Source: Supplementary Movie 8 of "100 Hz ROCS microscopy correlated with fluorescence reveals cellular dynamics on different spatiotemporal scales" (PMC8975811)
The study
The authors improve Rotating Coherent Scattering (ROCS) microscopy, a label-free method in which an oblique laser beam sweeps once around the sample during each 10 ms exposure and the back-scattered light is summed into one image (about 160 nm resolution). They apply it to several kinds of living cells.

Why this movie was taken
It is part of the section on imaging the cell cortex and filopodia. It shows two living J774 mouse macrophages on a coverslip; no drug treatment is mentioned. Illumination is by total internal reflection, so mainly the outer 0.2-0.3 µm of the cell near the glass is lit. There is a single panel. The false colour (black to red to yellow-white) appears to show scattered light intensity; it is not a fluorescent marker and is not specific to any one molecule. Recorded at 100 Hz; the printed clock runs from 0.00 to 11.96 s over 300 frames, about 0.04 s per frame, so the file is probably thinned or averaged (unsure which). Scale bar 2 µm.

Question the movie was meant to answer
How do the filopodia and cortex of these macrophages behave over time, and does this differ between places?

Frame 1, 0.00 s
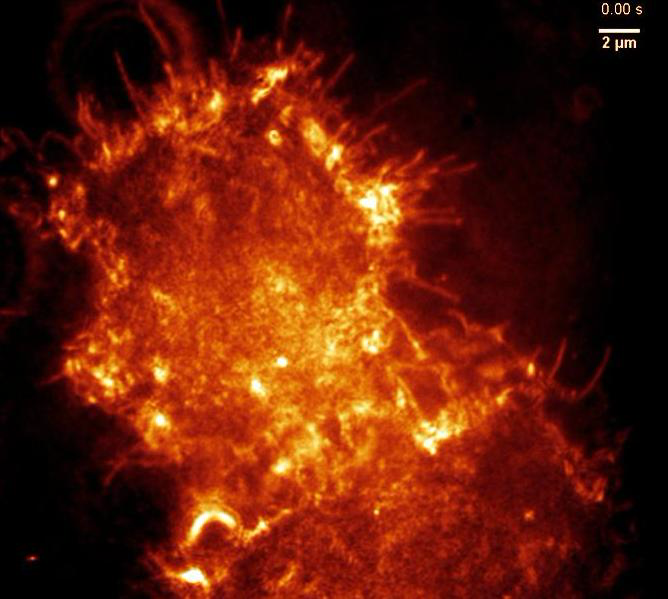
Two J774 macrophages, phagocytes that probe their surroundings by touch, are spread on glass and meet along a shared border. Each is bounded by a plasma membrane over a thin cortex of crosslinked actin and myosin. Filopodia, membrane fingers around bundled actin, extend from it. In other work, actin subunits add at the filopodial tip while rearward flow pulls the bundle back, so the balance sets growth or retraction; thermal forces and cortical motors also bend and swing the shaft. In macrophages, filopodia can catch particles and draw them to the cell body. Filming at this speed probes how these motions and the cortex differ from place to place.

At the start, the upper cell is well spread and already polarised in its protrusions: straight filopodia, up to roughly 4 µm long, radiate from its upper and right margins, while its left margin carries shorter, looped or ruffled projections. Strongly scattering clumps at the filopodial bases are probably dense actin, folded membrane or close adhesion, which scattering alone cannot separate. The ventral cortex is finely mottled, with compact bright bodies and a small ring that may be vesicles. Near the contact, thin processes span the gap between the cells, perhaps filopodia or retraction fibres. A single frame cannot say which protrusions are growing.

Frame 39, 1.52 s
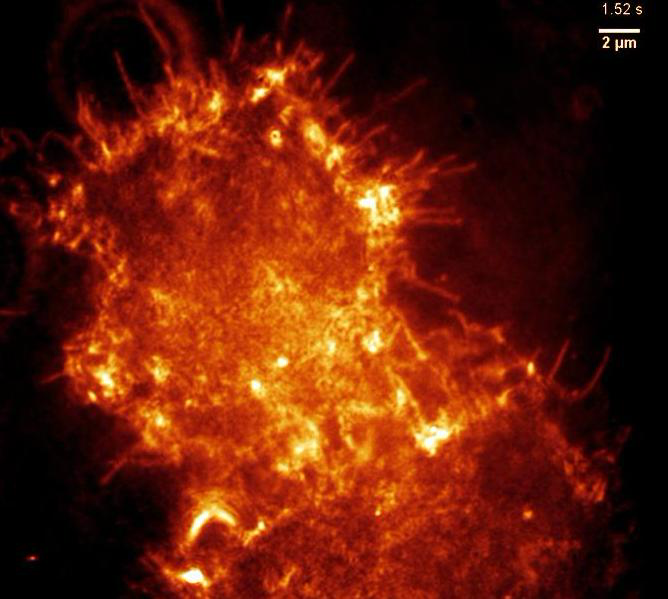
Over these 1.5 s most filopodia hold still while the cell edge and cortex rework themselves. The straight filopodia on the upper and right margins keep nearly the same length and angle, as expected if their actin bundles are stiff and perhaps partly stuck to the glass. Filopodia in another cell type grow at about 0.07 µm/s [PMC6689027], so a real extension over this time could still be near the resolution limit. One filopodium at the lower-left margin, hooked at its free end, reaches perhaps 0.2 µm further, too little yet to tell growth from straightening.

The left margin is livelier: its small loops rearrange, two compact bodies dim there, and another dims just inside the lower-left margin. These may be ruffles or vesicles moving out of the shallow lit layer. The clump at the top margin separates further into two lobes, and the arched fold near the lower contact becomes more peaked, probably as membrane and underlying actin shift. Beside the gap, two thin strands now meet as a fork. The small ring barely moves, as if tethered or confined.

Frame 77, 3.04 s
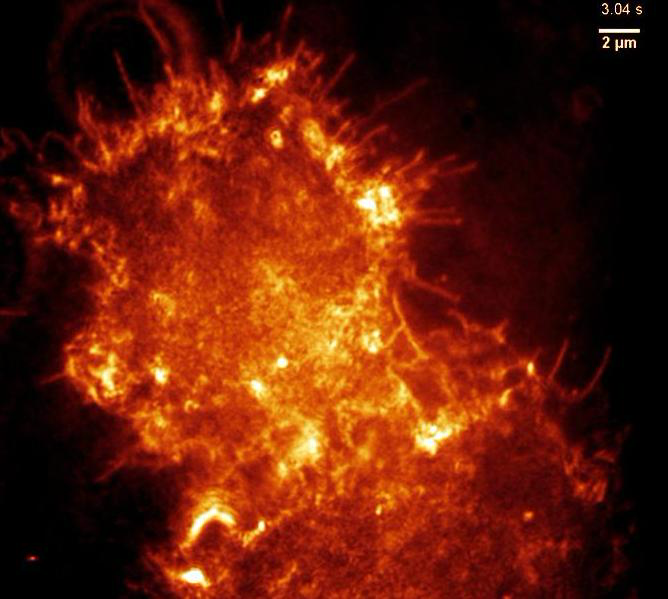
A thin process beside the cell-cell gap whips sideways while the straight filopodia on the upper and right margins stay put. From about 2.3 s a segment some 2 µm long shows beyond the fork, along the upper cell's edge. Around 2.5 s it leans about 20° toward the cell within 0.08 s, then swings back, and its outer end drops out of view and returns several times before 3.04 s. Actin assembly cannot do this, so an existing process with a loosely held end is bending in and out of the lit layer; J774 filopodia have been seen to swing 7° in 64 ms [PMC4964612]. Thermal forces or cortical motors could drive it.

The hooked filopodium at the lower-left margin is different: it lengthens steadily, now by about 0.4 µm since the start, and its end straightens. That pace, about 0.12 µm/s, fits tip assembly outrunning rearward flow. Just inside that margin, a compact body keeps fading, while a spot deeper in the cell opens into a C-shaped outline about 0.6 µm across, perhaps a vesicle or membrane fold reaching the lit layer.

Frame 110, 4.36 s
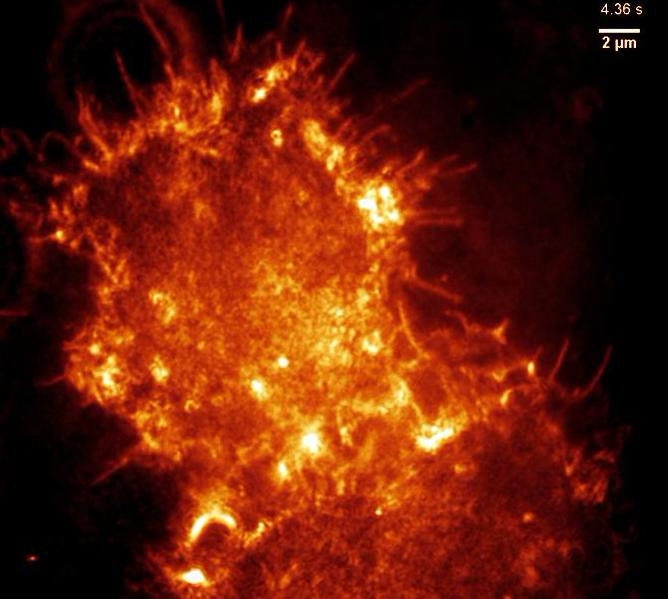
Growth at the lower-left margin now stands out from the fast movements elsewhere. The lower-left filopodium gains about another 0.3 µm and lies straight, and a thinner neighbour higher on the same margin begins to lengthen after about 3 s. Both advance gradually from fixed bases, as expected of tip assembly, although a process settling onto the glass could look similar. Straight filopodia on the right margin still hold.

The fork beside the gap keeps both its arms. The arm on the cell side dims by roughly a quarter but is still present at 4.36 s, so only its height or orientation need have changed. The segment beyond the fork leans against the cell edge, fades and returns, which again fits bending of a process already there.

At the left margin, an outward-pointing process strengthens and its base brightens while a compact body above it dims. The loops there persist, their walls varying in strength. At the contact, diffuse scattering gathers into two compact bodies, perhaps by cortical condensation or by vesicles or membrane folds nearing the glass.

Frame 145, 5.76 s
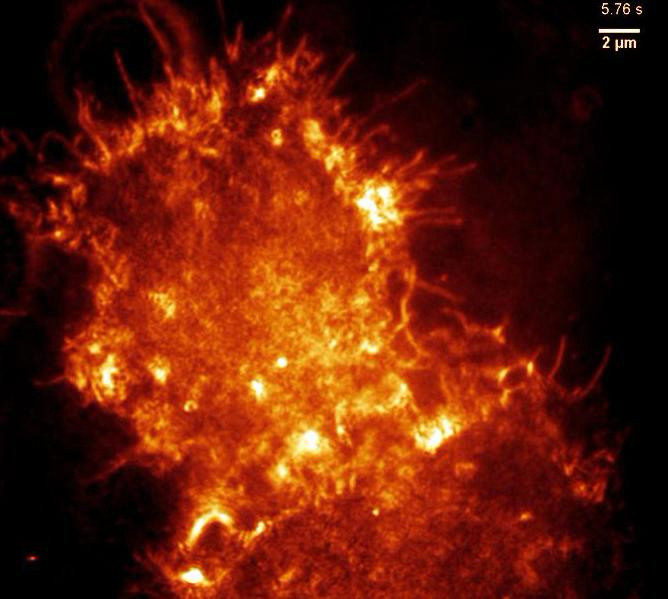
The segment beyond the fork swings away from the upper cell and stands upright, while both arms below it stay in view. Its mean angle shifts by more than 10° between about 4.4 and 5.1 s, and by 5.76 s it runs back along the cell edge with a kink near the fork. A flexible process held near the fork and freer at its far end would behave like this; whether motors or thermal and membrane fluctuations move it cannot be told here.

Elongation continues elsewhere. The lower-left filopodium has gained about 0.9 µm in 5.8 s, roughly 0.15 µm/s, and its neighbour keeps lengthening. One filopodium on the top margin starts to extend, and the straight one beside the gap has gained about 0.3 µm, so tip assembly is not balanced everywhere. Those on the right margin still hold within about 0.1 µm.

At the left margin a short projection brightens by about 5.0 s. Near the gap, two bright spots become joined by a small loop, probably a ruffle or bending protrusion. A diffuse patch of the upper cell's cortex begins to dim, perhaps lifting or dispersing.

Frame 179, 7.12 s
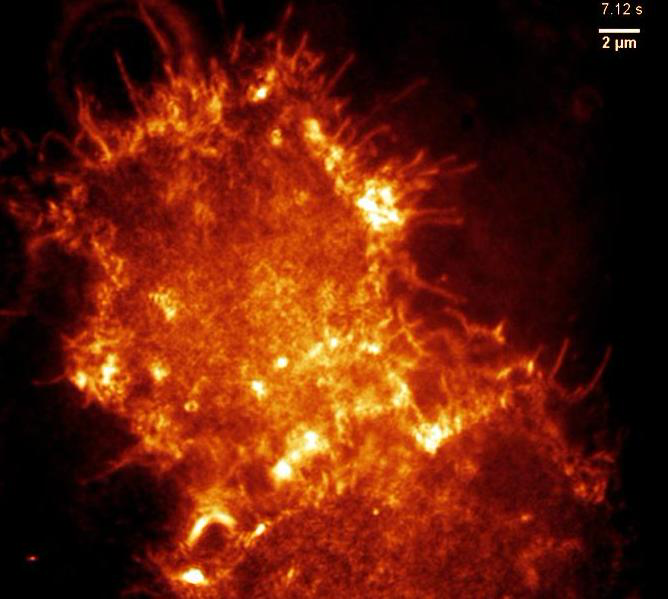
The segment beyond the fork loses and regains its outer end within fractions of a second. The outer end drops out at about 5.9 s, is back by 6.1 s, dips again near 6.2 s, is distinct from 6.3 to 6.8 s and fades by 6.9 s. Both arms of the fork remain, and from about 6.2 s a short stub shows on their far side, so the fork looks like a cross. Actin cannot rebuild microns this fast; an anchored, flexible process is probably flicking through the lit layer, and the cross suggests two overlapping filopodia.

Near the contact, the lower of two compact bodies brightens by 6.44 s and the space between them begins to fill. The diffuse cortical patch above keeps dimming to about 7.1 s, leaving separate spots, as if membrane or cortex were rearranging in height or density. The small loop near the gap opens, and a left-margin body flares briefly.

The lower-left filopodium slows after about 6.3 s, while its neighbour and the extending one at the top margin add more length. Right-margin filopodia still hold.

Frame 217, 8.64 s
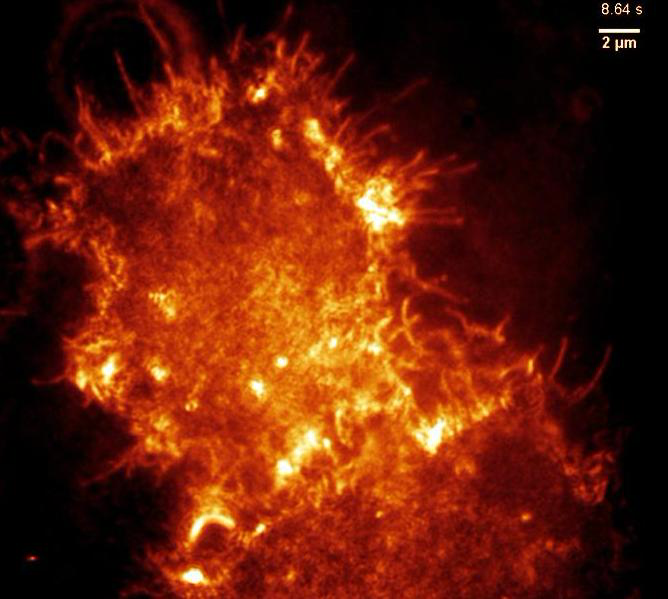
The contact zone keeps reshaping while the lower-left filopodium nearly pauses, adding only about 0.1 µm. Its neighbour also stops. Such pauses are usual in filopodia of other cells, where growth alternates with rest [PMC6689027].

Close to the gap, a broad, strongly scattering patch of the upper cell's cortex shrinks steadily from about 7.3 s and is a narrow strand by 8.64 s. A folded membrane or cortical condensate probably flattened, dispersed or lifted; scattering cannot say which. On the cell side of the fork, a short curved strand becomes distinct, perhaps a ridge or process settling toward the glass. The fork still looks like a cross, and its stub comes and goes while the other limbs remain, which favours overlapping filopodia over one branched shaft.

The small ring near the top margin stays put but becomes two-lobed with a smaller hole, while the outline inside the lower-left margin, now closed, shows as two joined spots. Membrane folds or tilting vesicles would fit both. At the left margin an outward projection brightens by about 7.7 s, and a thin new one slowly appears lower down.

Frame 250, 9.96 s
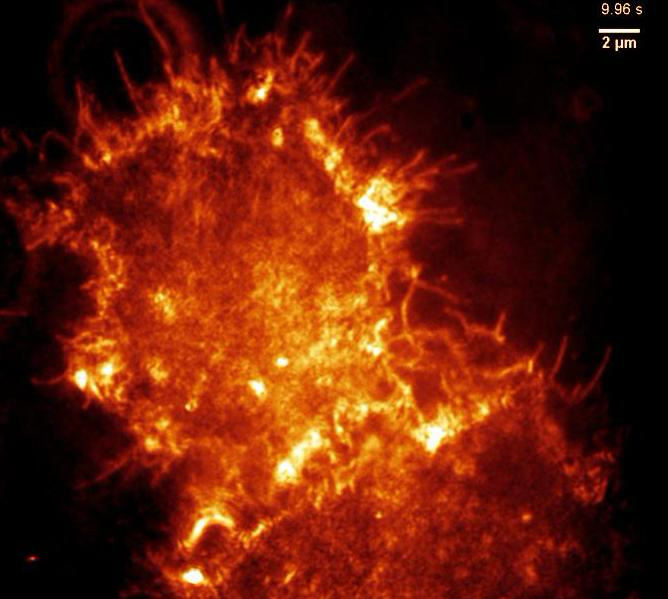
The segment beyond the fork settles into a curved strand about 3 µm long and swings much less. The stub opposite fades by about 9.1 s, and by 9.28 s the strand runs along the upper cell's edge to the base of the straight filopodium there, where a bright node appears. It keeps that shape to 9.96 s, varying by only a couple of degrees, so it may be caught at that end or pressed against the membrane. With the stub gone, one kinked process could also explain it.

The lower-left filopodium starts again after its pause, gaining about 0.3 µm between roughly 8.8 and 9.9 s. A short filopodium at the outer corner of the gap tilts upright and is now distinctly longer than at the start. Growth therefore comes in bursts and differs between neighbours.

At the contact, the bright bodies are more nearly joined into a slanted bar, perhaps as membrane folds or cortex gather near the glass. At the lower-left margin one compact body brightens strongly from about 9 s as another just inside dims, probably through separate height changes or vesicle movements. The right-margin filopodia and the small ring remain in place.

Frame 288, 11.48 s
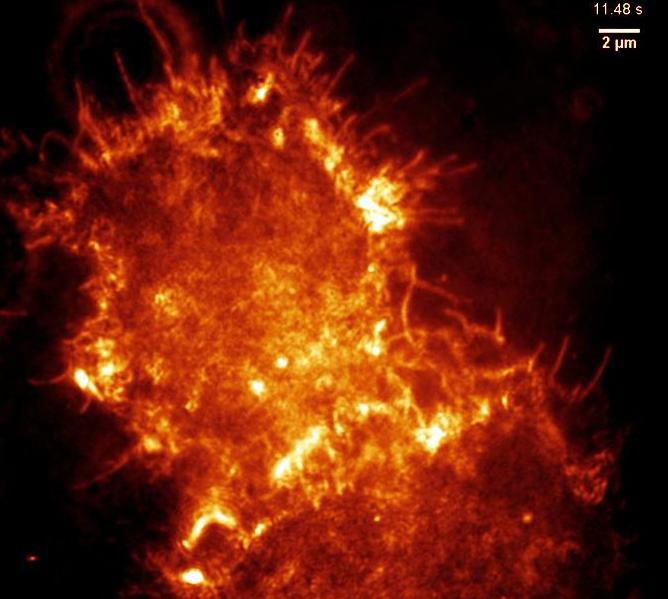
The process beside the gap now bends far less: its swing is under 2°, against about 7° in the early seconds. Its outer end still drops out briefly near 10.3 and 11.35 s, so it is probably held loosely, by the glass or a neighbouring membrane, rather than fixed; no attachment can be seen. The fork below it has shifted by roughly 1 µm toward the gap since the start, perhaps as two filopodia unzip or the cortex carries their roots.

At the lower-left margin a short new spike lengthens beside the brightest compact body, which becomes elongated, and the thin neighbour resumes growth. The lower-left filopodium, now about 1.4 µm longer than at the start, barely advances.

At the contact the bar is continuous from about 10.1 s, probably as folded membrane and cortex draw together near the glass. The arched fold sharpens, and a separate bright spot forms at one end.

Filopodia on the right margin have kept their length within about 0.15 µm, whether tip assembly balances rearward flow or both are paused. One on the top margin and one beside the gap have instead gained 0.6-0.7 µm.

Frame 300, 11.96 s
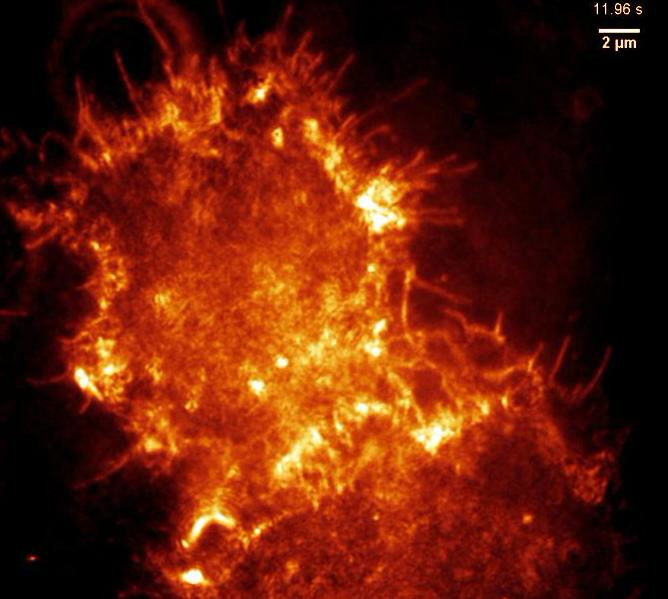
Over this last half second the cells change little. The strand beyond the fork stays in view along the upper cell's edge and straightens slightly from about 11.8 s, while the two arms below it, already faint, weaken further. It may therefore be held near its outer end while the part below lifts out of the lit layer. The bar of folded membrane or cortex at the contact dims in the final frame, but it dipped as much near 11.5 s and recovered, so this looks like ordinary flicker. At the lower-left margin, the short new spike and the thin filopodium above it edge outward, and the longest one stays extended.

Across 12 s these macrophages thus show three behaviours side by side: straight filopodia on the right margin with near-zero net extension, a few processes that lengthen by 0.6-1.4 µm over seconds, and fast, reversible bending of a process beside the gap. Stiffness, adhesion, tip assembly or local motor activity could produce these differences, but scattering alone cannot separate them.

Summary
Macrophages explore by touch, extending actin-bundled filopodia from a membrane backed by a thin actin-myosin cortex. Tip assembly and rearward flow set filopodial length; thermal, membrane and motor forces move the shafts. Over 12 s three behaviours appear side by side. Straight filopodia on the right margin, and several on the upper margin, kept their length within about 0.15 µm. Others lengthened: a hooked filopodium at the lower-left margin straightened and gained about 1.4 µm, with a pause around 6.5-8.8 s, while a thin neighbour, one at the top margin and one beside the gap each gained about 0.6-0.7 µm.

Beside the cell-cell gap, a process reaching beyond a fork of two strands swung by about 20° within 0.08 s near 2.5 s and repeatedly lost and regained its outer end until about 7 s. From 9.28 s it held a curved form, bending less. This is too fast for assembly, so it was probably moving through the lit layer. One lobe of the clump at the top margin faded between about 3 and 9 s, and bright bodies near the contact joined into a bar by about 10 s.

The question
Partly answered. Behaviour clearly differs between places. Comparing 0.00, 7.12 and 11.96 s shows stable filopodia on the right margin but lengthening ones at the lower left. The frames at 3.04, 7.12, 9.96 and 11.96 s show the process beside the gap changing shape. This agrees with the authors' caption, which describes static adherent filopodia and highly dynamic dorsal ones, though height is not visible here. The cortex also varies: the right-margin clump stays dense, while scattering near the contact gathers into a bar. The movie does not show why. Scattering cannot separate actin, membrane and vesicles, height changes can mimic growth or loss, and two cells over 12 s cannot establish how general the pattern is.

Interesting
1. At the lower-left margin, one filopodium lengthens by about 1.4 µm and a neighbour by about 0.6 µm, averaging roughly 0.12 and 0.05 µm/s, in bursts and pauses. Filopodia in HeLa cells grow at about 0.07 µm/s between pauses [PMC6689027], so actin-driven growth fits. The authors' close-up of the longer one, captioned as elongation through tip searching, shows it still extended at 40 s. Moderately sure; settling toward the glass could mimic part of it. Test with labelled actin and tip proteins, and a low cytochalasin D dose.

2. The process beside the gap swings by about 7° (standard deviation) early but under 2° after about 10 s, perhaps through loose capture by the glass or a neighbouring membrane. J774 filopodia can swing 7° in 64 ms [PMC4964612], and twist of the actin shaft can bend and rotate filopodia in other cells [PMC8960877]. Movement is fairly certain, capture is not. Test with membrane dye and fast three-dimensional imaging, myosin inhibition and non-adhesive coatings.

3. Small rings behave differently: one near the top margin stays put, becomes two-lobed and then shows its hole again, while another, about 0.6 µm across, opens from a spot inside the lower-left margin at about 2-3 s, closes by about 7 s and lasts to the end. They could be vesicles near the membrane, macropinosomes or folds. Low confidence. Test with fluorescent dextran and endosome markers correlated with ROCS.

